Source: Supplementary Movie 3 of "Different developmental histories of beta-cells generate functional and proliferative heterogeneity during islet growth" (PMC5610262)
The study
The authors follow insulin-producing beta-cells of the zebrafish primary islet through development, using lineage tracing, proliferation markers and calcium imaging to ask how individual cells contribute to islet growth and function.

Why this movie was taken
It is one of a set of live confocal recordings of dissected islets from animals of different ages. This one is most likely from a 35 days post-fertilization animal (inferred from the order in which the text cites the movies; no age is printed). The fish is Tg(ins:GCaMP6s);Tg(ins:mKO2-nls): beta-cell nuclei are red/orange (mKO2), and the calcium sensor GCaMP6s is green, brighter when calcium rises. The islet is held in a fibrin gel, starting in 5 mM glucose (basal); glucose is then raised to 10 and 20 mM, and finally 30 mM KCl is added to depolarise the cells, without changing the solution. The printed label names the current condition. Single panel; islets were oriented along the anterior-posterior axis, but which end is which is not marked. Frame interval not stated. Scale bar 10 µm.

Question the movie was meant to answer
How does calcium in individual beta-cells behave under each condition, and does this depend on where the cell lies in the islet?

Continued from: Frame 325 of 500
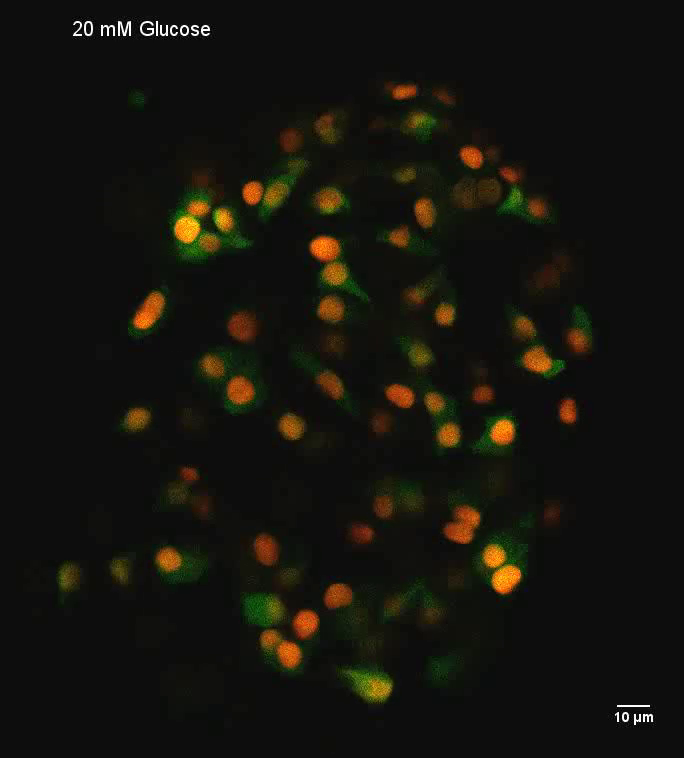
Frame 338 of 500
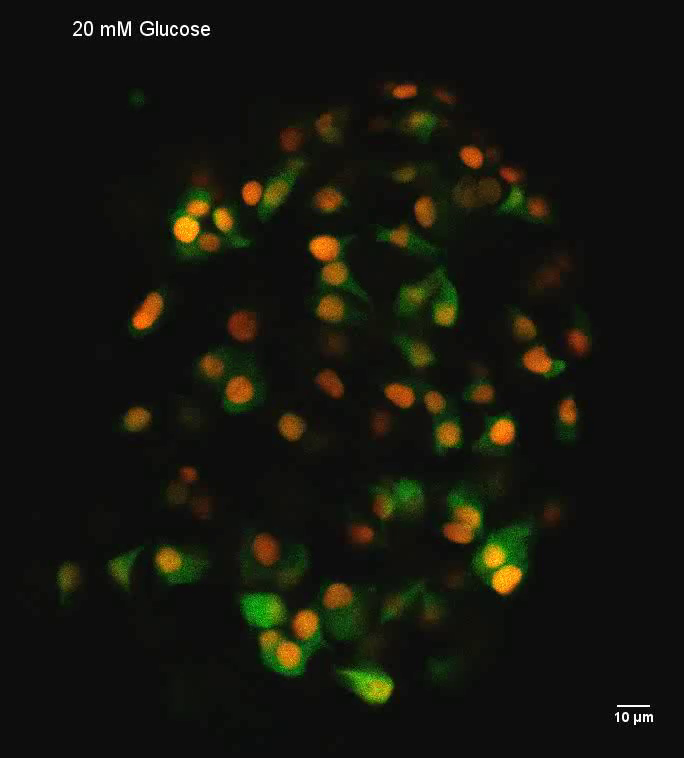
The tapered cell's half of the islet leaves its trough with another tightly shared calcium rise at 20 mM glucose. Within about two frames at the end, calcium surges in the cells touching the rounded cell and the interior groups, while the rounded cell, which started slightly earlier, climbs further. The tapered cell and one of the marginal pair had never gone dark and were already brightening several frames before. Such abrupt, nearly shared onset suggests that many cells were sitting just below threshold and coupling, perhaps through cells outside this plane, tipped them together. A common metabolic recovery could also contribute, and no front is resolved.

The other half starts earlier and more locally. A curved interior cell, probably the one that went dark, refills abruptly early on, and its neighbour follows gradually. The interior cell that fired against the last decline fires again at the same time as the curved cell and stays active, so it cycles ahead of the tapered cell's half. The middle cell of the extending row also rises before the burst.

Two touching cells at the margin lose calcium just as the burst begins, and some cells beside responders stay quiet, so recruitment remains incomplete. Participants again include margin and interior, favouring regional grouping over depth.

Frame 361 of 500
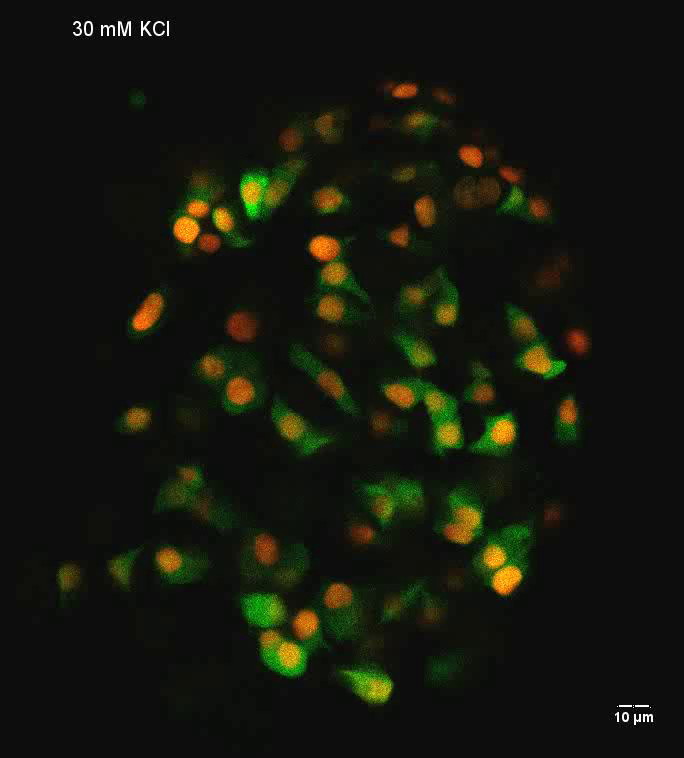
The islet first finishes its 20 mM glucose recovery, then enters KCl without yet showing the shared surge that direct depolarisation should produce. Still in glucose, the interior trio and the strongly mKO2-labelled cell beside it brighten together, so that cell now joins its region after several cycles out of phase. Two neighbouring marginal cells follow, then the spindle-shaped interior cell fills abruptly, and last a group inward of the extending row.

After the label changes, the narrow interior cell switches on along its length, followed by a near-marginal cell that had been quiet here and now flares intensely. The narrow cell fired in glucose before, so only the flare hints at KCl, probably reaching this cell first as K⁺ mixes unevenly through bath and gel.

Meanwhile, an interior cell and the cluster around the large round nucleus lose signal, a loss starting under glucose. Several cells stay silent, but it is too early to call them unresponsive to KCl.

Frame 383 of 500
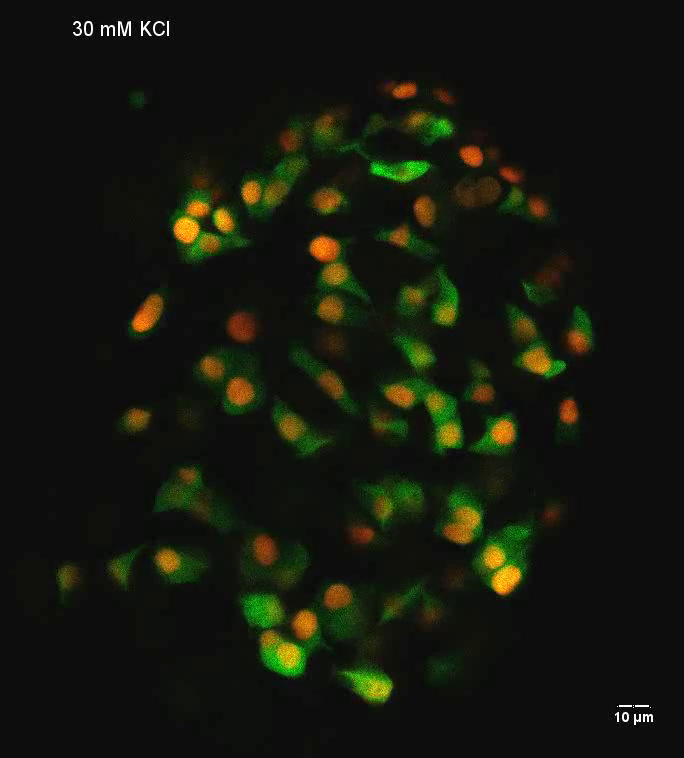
KCl is now recruiting beta-cells one after another, mostly in the half away from the tapered cell, rather than in a single surge. An interior cell beside the trio switches on first, then a marginal cell on the trio's side, but both had fired in glucose, so they do not by themselves show a KCl effect. Late in the interval, cells near the far end that had stayed silent through every glucose step fill: a thin process lights before a spindle-shaped body nearby flares, possibly one cell crossing the plane. These far-end cells evidently have working calcium entry.

The staggering fits K⁺ diffusing slowly through gel and tissue, with each cell opening its voltage-gated channels at its own threshold. The earlier near-marginal flare decays although KCl remains, probably through channel inactivation plus calcium removal.

Meanwhile, the tapered cell's half still oscillates. Its cells dip together early on, losing some 15 to 40 per cent of their signal, and recover within about two frames of one another, the trio included. A shared dip and rebound under KCl means that repolarisation still reaches these cells, so depolarisation there is probably still incomplete and glucose-driven cycling continues on top of it. Several nuclei, marginal and interior, still lack visible GCaMP6s signal, so silence is not confined to one depth.

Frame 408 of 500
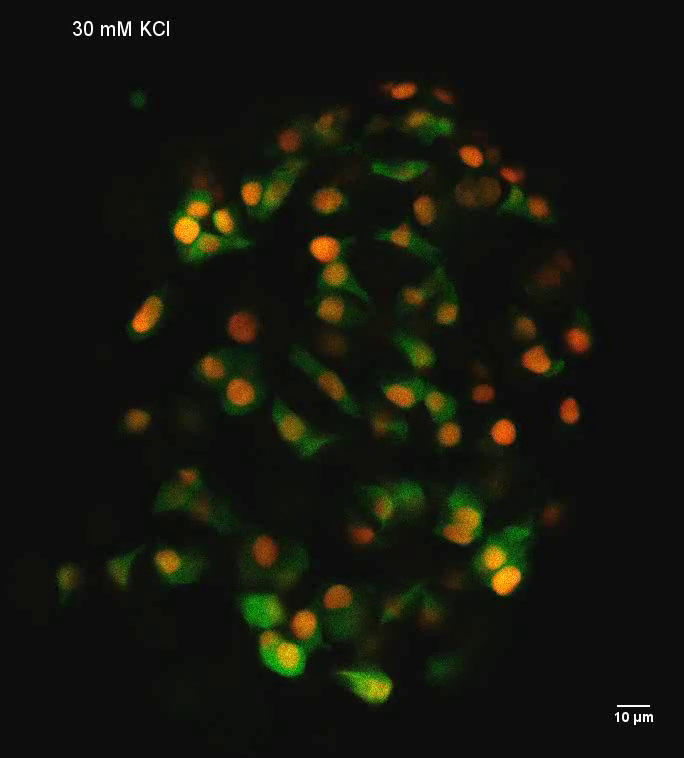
KCl has stopped recruiting beta-cells visibly and calcium is now falling, chiefly in the flank beside the interior trio, while most of the tapered cell's half, the extending row and the opposite flank hold nearly steady. The strongly mKO2-labelled cell empties first and fast. The marginal cells outside it, the nearest trio member and the curved interior cell then fade gradually, and the spindle-shaped body near the far end loses most of its signal only last, as its thin process vanishes.

The tapered cell itself makes a separate cycle: it falls to about a third of its signal and recovers by the end, while its neighbours dip only slightly. A marginal cell can therefore still repolarise and fire again under KCl, now out of step with its group, so cycling persists in at least this cell.

High K⁺ should keep these membranes depolarised, so the decline elsewhere probably reflects voltage-gated calcium channel inactivation, with pumps clearing calcium faster than it enters. The staggered loss may follow when K⁺ reached each cell. A glucose-driven repolarisation is also possible if K⁺ remains low locally. Bleaching is unlikely, because neighbours keep their signal. Losses span margin and interior, again grouping by region rather than depth.

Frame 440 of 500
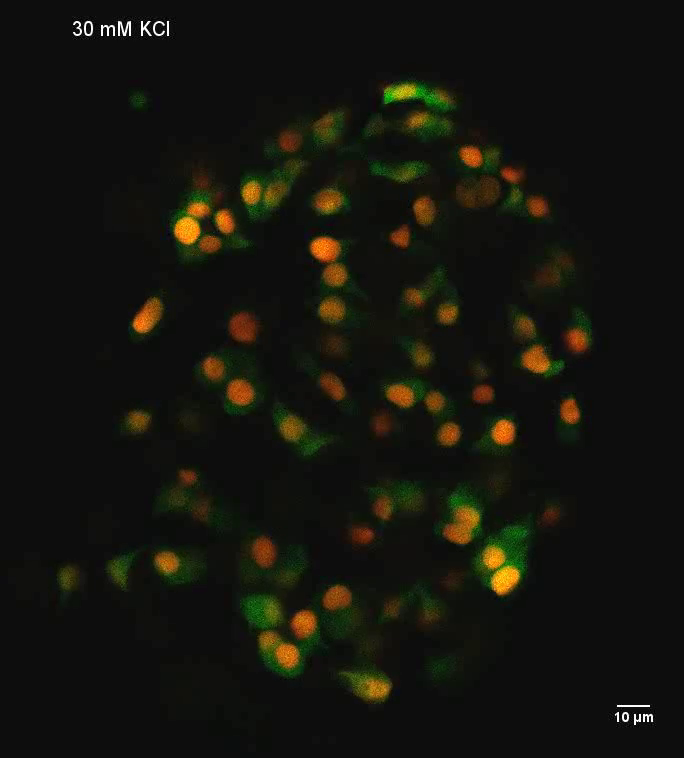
KCl recruitment resumes at and near the islet margin while calcium drains from many interior beta-cells, so the earlier halt was only a pause. The near-marginal cell that flared at the start of KCl, beside the cluster around the large round nucleus, flares a second time, peaks and decays within the interval, and the cell touching it shows no matching rise. Its calcium channels had evidently recovered from whatever ended the first flare, which also means its membrane was not simply clamped depolarised. Later, a dark cell at the margin opposite the tapered cell fills intensely and its neighbour follows. Such bright onsets suggest strong calcium entry once threshold is crossed; late K⁺ arrival could delay it, although glucose is still present and could contribute. The second pair's order would also fit coupling.

In the flank beside the trio, a strongly mKO2-labelled cell, probably the one that emptied, regains a weak rim, as does a marginal cell outside it. Calcium entry there was evidently not permanently inactivated.

Elsewhere, the narrow cell and central column fade gradually, and one interior cell loses its cytoplasmic signal early. The tapered cell and its neighbours dim too, so KCl does not hold a plateau there, whereas the marginal pair stays bright. Gains now favour the margin, but only for this interval.

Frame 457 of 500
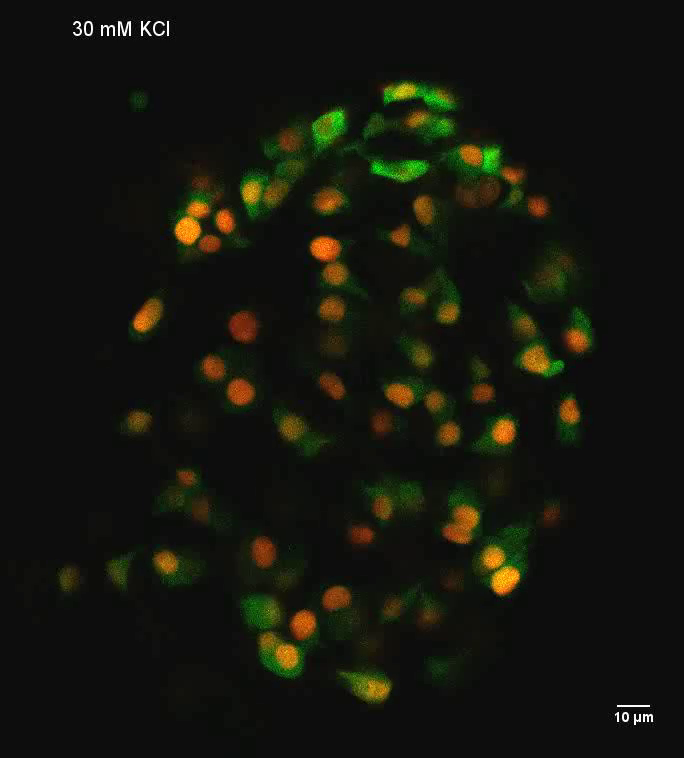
KCl recruitment now concentrates at the end opposite the tapered cell, where several beta-cells at or just inside the margin flare nearly together. A cell lying between the marginal pair there and the cluster around the large round nucleus brightens first and gradually; then it, the spindle-shaped body and a small cell across the arc all rise steeply over the last few frames. The steep phase suggests voltage-gated channels crossing threshold, after slow K⁺ build-up or with help from glucose. The spindle-shaped body had faded under KCl, so its calcium entry could recover. Thin processes between some of these cells might help coordinate them, but contact is not resolved.

On the flank beside the trio, the strongly mKO2-labelled cell and its marginal neighbours strengthen more modestly.

The marginal pair near the tapered cell, which had held its signal, now dims somewhat, and the narrow cell remains nearly dark. The tapered cell and its neighbours have stopped falling and edge upward, so the islet still has no common KCl plateau. Gains again favour the periphery, but chiefly in one region.

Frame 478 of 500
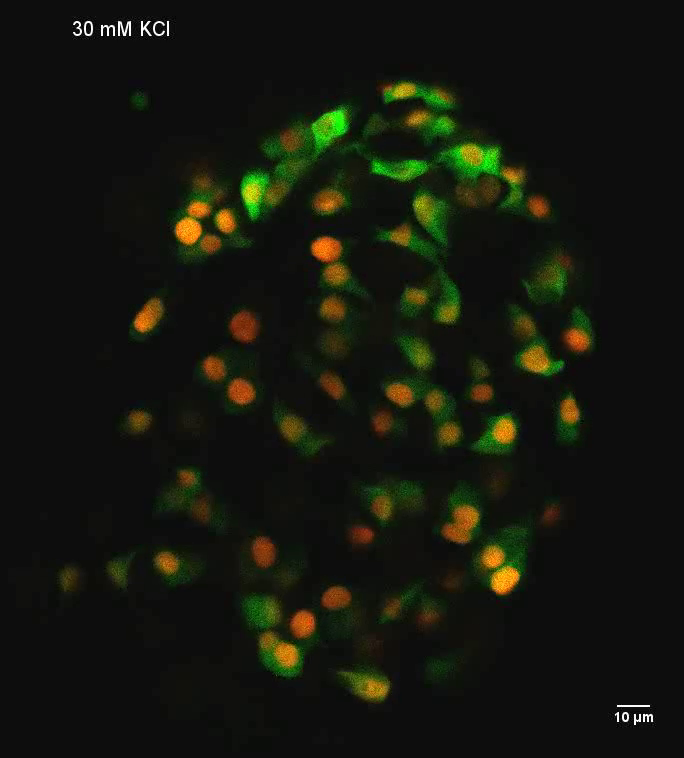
KCl recruitment now extends inward from the end opposite the tapered cell, so the late response is no longer mainly peripheral. At the arc, the cell beside the large-round-nucleus cluster brightens steeply, probably the one that flared and decayed earlier under KCl. A cell on the other side, whose immediate neighbour was already bright, then fills around its nucleus. The interior cells beneath follow more gradually: two show calcium spreading visibly into their tapering processes, and a curved one deeper in, probably the one that faded earlier, regains signal.

This roughly outside-to-inside order would fit K⁺ penetrating slowly through tissue. Coupling where the processes come close could also contribute, although contact is not resolved, and glucose remains present. Renewed responses suggest that calcium-channel inactivation, if it caused the earlier decline, was reversible.

The outermost pair and the spindle-shaped body meanwhile dim slightly, probably as removal overtakes entry. The tapered cell's half holds nearly steady and several nuclei still lack a clear calcium response, so grouping remains regional.

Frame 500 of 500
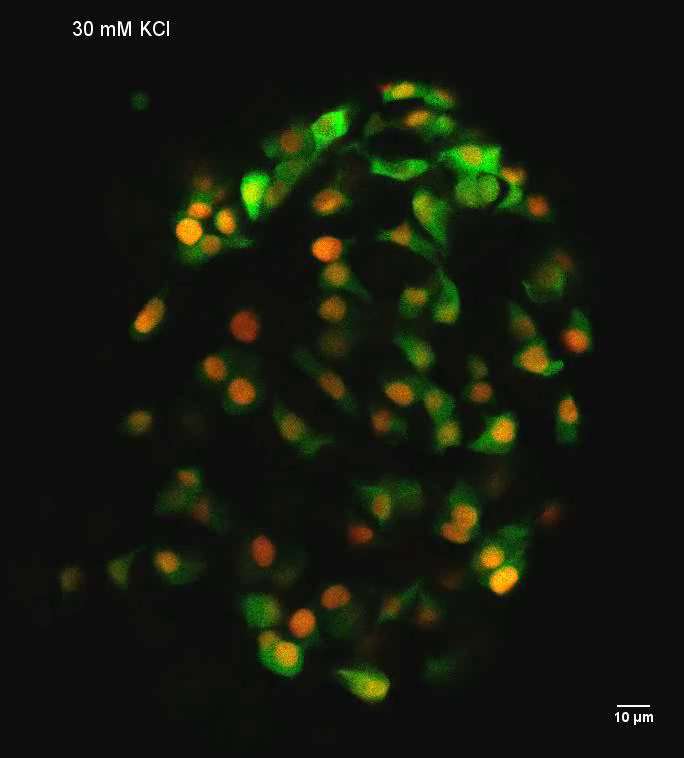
At the end of the recording, KCl is still bringing in beta-cells, and the two daughters of the dividing cell are now among them. Just beneath the brightest cells at the end opposite the tapered cell, these two adjoining rounded bodies, without a visible calcium rise until shortly before, gain GCaMP6s signal progressively and in lockstep while their mKO2 stays unchanged. The signal fills each from edge to edge, as expected of whole rounded cells rather than of nuclei. Newly divided beta-cells can therefore admit calcium. Their shared time course would fit a remaining cytoplasmic bridge between them, or simply equal exposure to K⁺.

The narrow interior cell, nearly dark earlier under KCl, refills gradually along its length. Weaker rims appear around a pair inside the marginal cell with the elongated nucleus and around a cell deeper in, while a cell in the large-round-nucleus cluster lights up into its process. The tapered cell nearly doubles its signal and its neighbours rise a little, and the bright arc largely holds. These gradual rises would fit slow K⁺ build-up in the tissue, with modest entry just exceeding removal; recovery of calcium channels or continuing glucose drive could contribute.

Several silent cells proved merely late. Others still show no clear response, so low sensor expression or insufficient K⁺ cannot be excluded. In this optical section, regional grouping and timing describe activity better than depth alone.

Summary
Beta-cells turn glucose metabolism into K-ATP closure, depolarisation and calcium entry, as known from other work and conserved in zebrafish (PMC5367309); GCaMP6s reports the calcium step. At 5 mM glucose (to frame 50) most cells are quiet, but active cells in the tapered cell's half surge together near frames 32 and 42, and this shared pulsing runs on across the step to 10 mM (frames 52, 60, 73, 88), at times with a cell more than 120 µm away. At 10 mM the pulsing then breaks up into small groups that take turns (to frame 200), with little cumulative recruitment. At 20 mM (from frame 201) recruitment broadens after a lag (frames 235-249). The tapered cell's half then rises and falls as a region (recovering near frames 270, 292 and 337), probably through coupling plus a shared metabolic rhythm, while other regions keep different time.

KCl (from frame 351) bypasses K-ATP control, yet it recruits cells gradually. The tapered cell's half still makes a shared dip and rebound near frame 367, so KCl does not at once stop the oscillation. Calcium falls in part of the islet around frame 408, then cells at the end opposite the tapered cell flare (frames 430-478) and interior cells follow slowly to frame 500. Slow or uneven K⁺ entry probably contributes; among the companion recordings the KCl response was prompt in one and delayed by about 50 frames in another.

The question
Partly answered. Calcium behaviour clearly depends on condition: activity confined to a minority of cells in 5 mM glucose, shared pulses and then local alternating groups in 10 mM, broad recruitment with regional oscillation in 20 mM, and staggered responses to KCl. The regional synchrony is more than was reported for isolated adult zebrafish islets, where beta-cells looked poorly coupled (PMC6546968), and closer to the activity coupling seen in living larvae (PMC9007585).

Position matters by region more than by depth. Of 66 cells scored against their own maximum, 41 of 42 in the rest of the islet responded in 20 mM, but only 12 of 24 at the end opposite the tapered cell; activity in 20 mM followed the long axis (rank correlation about 0.4) and not distance from the margin (about 0). Unmarked axis ends, one optical section, one islet and uneven K⁺ access prevent a general positional rule. Cells that stayed silent cannot be called non-functional.

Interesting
1. A beta-cell probably divides during the recording. An oval body with dim, diffuse mKO2 lengthens from about 13.5 to 16 µm, its waist narrows from 9 to 5 µm (frames 1-160) while its total mKO2 stays nearly constant through most of the pinching, and two bodies about 9 µm across remain. Diffuse mKO2 fits nuclear envelope breakdown. High confidence that one body splits in two, moderate that it is mitosis, since chromosomes are not labelled. The daughters stay silent in glucose and fill with calcium together only in late KCl (frames 478-500), as if dividing cells have calcium entry before glucose coupling; their silent neighbours make region an alternative. Test with chromatin and membrane markers, phospho-histone H3 and repeated calcium imaging.

2. Half of the scored cells at the end opposite the tapered cell respond only in KCl. They may have working calcium entry but weaker glucose sensing. Moderate for the pattern, low for the cause. Test with a K-ATP blocker such as tolbutamide, glucokinase activation, perifusion and maturity markers.

3. The strongly mKO2-labelled cell beside the interior trio runs out of phase with its region in 20 mM (294-325), with no overall correlation to the tapered cell's group. It may be weakly coupled or have its own slower rhythm. Moderate confidence. Test with volumetric imaging, gap-junction block or single-cell photostimulation.

